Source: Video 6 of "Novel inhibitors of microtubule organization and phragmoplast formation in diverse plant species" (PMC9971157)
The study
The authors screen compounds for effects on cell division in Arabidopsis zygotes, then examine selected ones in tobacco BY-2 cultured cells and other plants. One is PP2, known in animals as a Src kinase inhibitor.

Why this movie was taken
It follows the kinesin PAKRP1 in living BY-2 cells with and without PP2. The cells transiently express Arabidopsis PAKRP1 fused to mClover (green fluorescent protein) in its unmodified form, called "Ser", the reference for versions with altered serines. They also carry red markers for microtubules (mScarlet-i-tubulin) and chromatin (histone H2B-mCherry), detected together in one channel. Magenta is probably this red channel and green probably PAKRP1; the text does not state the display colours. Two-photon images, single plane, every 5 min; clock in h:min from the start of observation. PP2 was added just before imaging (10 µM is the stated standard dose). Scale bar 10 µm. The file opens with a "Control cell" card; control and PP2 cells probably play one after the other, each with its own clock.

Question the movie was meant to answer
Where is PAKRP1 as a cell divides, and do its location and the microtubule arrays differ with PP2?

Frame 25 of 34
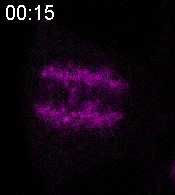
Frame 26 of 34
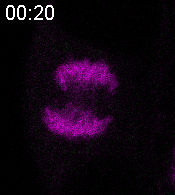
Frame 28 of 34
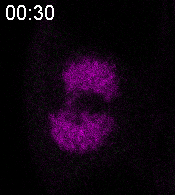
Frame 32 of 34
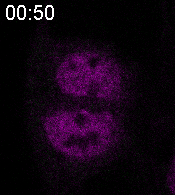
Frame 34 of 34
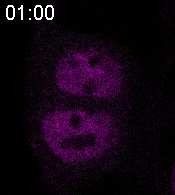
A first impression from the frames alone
With PP2, nuclei re-form on schedule while no phragmoplast or PAKRP1 midzone line appears. Frames show chromosome separation, chromatin decondensation and growing H2B-excluding cavities, but only a strand and haze between the sets and never a PAKRP1 line. The control filled this space with a tubulin barrel and a sharp PAKRP1 line within about 15 min of plate splitting. Mitotic exit is not visibly slowed, so general cell-cycle delay is a poor explanation. Inference: PP2 blocks assembly or upkeep of the phragmoplast fairly selectively. Loss of PAKRP1 recruitment could be the cause or the result.

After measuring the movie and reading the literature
Drug-treated plant cell rebuilds nuclei, skips dividing wall
In the one PP2-treated tobacco cell of this movie the chromosomes separate and two nuclei re-form, but no normal microtubule scaffold and no kinesin line for the new wall is seen, which is what the source paper already reports from this same movie.

Limits first: this movie holds one PP2 cell and one control, in one plane, and nothing here tests cause or kinase target. The one causal test in print, an Asp form of PAKRP1, did not rescue.

A plant cell divides by turning the spindle remnant into a phragmoplast with kinesin-12 (PAKRP1) along its midline. The control does this: the green line peaks at 36 at 00:30 and splits into two edges that reach the cortex. In the PP2 cell green contrast stays at 0.9-2.2, the no-line level, in 10 of 10 frames. A line of a fifth of control strength would have been seen in 5 of 5 frames tested; a tenth would not. Red signal between the sets is 0.27-0.46 of nuclear, against 0.84-0.87 in the control phragmoplast. Both PP2 nuclei grow without delay; cavities come early in one of them only. The observation is confirmed.

The defect appears in 5 of 5 scorable PP2 cells, one per movie: four BY-2, one moss. The repeats also narrow it. In 2 of 2 fast BY-2 movies a compact tubulin mass forms, nearly as bright as control at 6 min, holds no kinesin line and does not expand; in V4 it is diffuse by 16 min. So the array is abortive rather than never begun. PAKRP1L brightness matches control in V5, so dim expression, a real worry in this movie, is not the general reason. Two results go against a simple 'kinesin lost' reading: V7 has one faint frame above null (3.3 against control 27.8), and in moss the kinesin stays on microtubules without focusing (tubulin correlation 0.83-0.89); V5 hints at the same, V4 does not.

None of this is new. The source paper says PP2 blocked PAKRP1 (Ser) localization and phragmoplast formation, citing this movie, and Fig S8A brackets the strand as remnant bundles. Figs 3, 4, S1 and S9 show the related cases. PMC13323771 compares PP2 with loss of TIO kinase, which causes total failure more often than loss of class II Kinesin-12; PAKRP1 also needs MAP65-3 at the midzone. Several targets, or loss of midzone order, are therefore open, and untested here.

A side observation: PAKRP1 returns to nuclei in 3 of 3 scored controls but little in 3 of 3 PP2 cells. All three are dimmer in green, so this may be background; I give it 20%.

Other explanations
1) Marker too dim: real for green in V4, V6 and V7 but not in V5 or V8, and it cannot remove tubulin. Sole explanation 5%; contributor to the missing green here 40%. 2) Structure outside the plane: single plane, not testable here; no cortical edge in 10 of 10 frames and a repeat in 4 other cells make it about 5%. 3) Brief abortive array missed by 5-min sampling: seen in 2 of 2 fast BY-2 movies; about 75% for this cell; refines the main reading. 4) General delay or toxicity: against, nuclear growth is not slower (n=1); 5%. 5) Premature mitotic exit: larger nuclei sooner, but the upper nucleus shows no early cavities; 8%. 6) Kinesin lost because midzone order is lost (PAKRP1 needs MAP65-3): 40%, untested. In V8 the kinesin still binds microtubules but is not focused, correlation with tubulin 0.83-0.89 after anaphase against 0.28-0.34 before, and V5 shows a weaker rise, 0.39 to 0.76, which fits either 6 or a direct effect on kinesin; V4 shows none (0.20-0.34). 7) A kinase with several targets such as TIO (proposed in PMC13323771): 35%, untested.

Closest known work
PMC9971157 (opened; the source): the same cell and the same conclusion; nothing of the handed finding is left as new except rough nuclear timing in one cell. PMC13323771 (opened at passages): notes PP2 acts 'strikingly similar' to TIO-deficient pGL2»tio plants and suggests PP2 may block TIO; total phragmoplast failure is far commoner after TIO loss than after class II Kinesin-12 loss; same phenotype, different organism and genetic route. PMC6747500 (opened at passages): review; kin12a kin12b fails in microspores while somatic cells divide; MAP65-3 retains PAKRP1. PMC11074315 (not opened, abstract opening only): alpha-Aurora and MAP65-3; array delayed rather than absent.

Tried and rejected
Nuclear ratio with a vacuole-containing ring, replaced by a cytoplasm mask. Control frames 9-11 of V6 dropped from that measure because of merged or leaky masks. Measurements against my reading: V7 PP2 frame 25 contrast 2.9 and 3.3 when re-tested, above the cell's turned-axis null (at most 2.4), spread over all three thirds of the line, so a very faint, one-frame PAKRP1 line (about 12% of control) is possible; red midzone ratio there 0.57. The upper PP2 nucleus in V6 has no early cavities. V8 kinesin remains on microtubules. V5 PP2 green contrast drifts 4.3 to 6.2. Splices, repeated frames: none seen; saturated pixels fit clock and scale bar. V1, V2, V9 not opened.

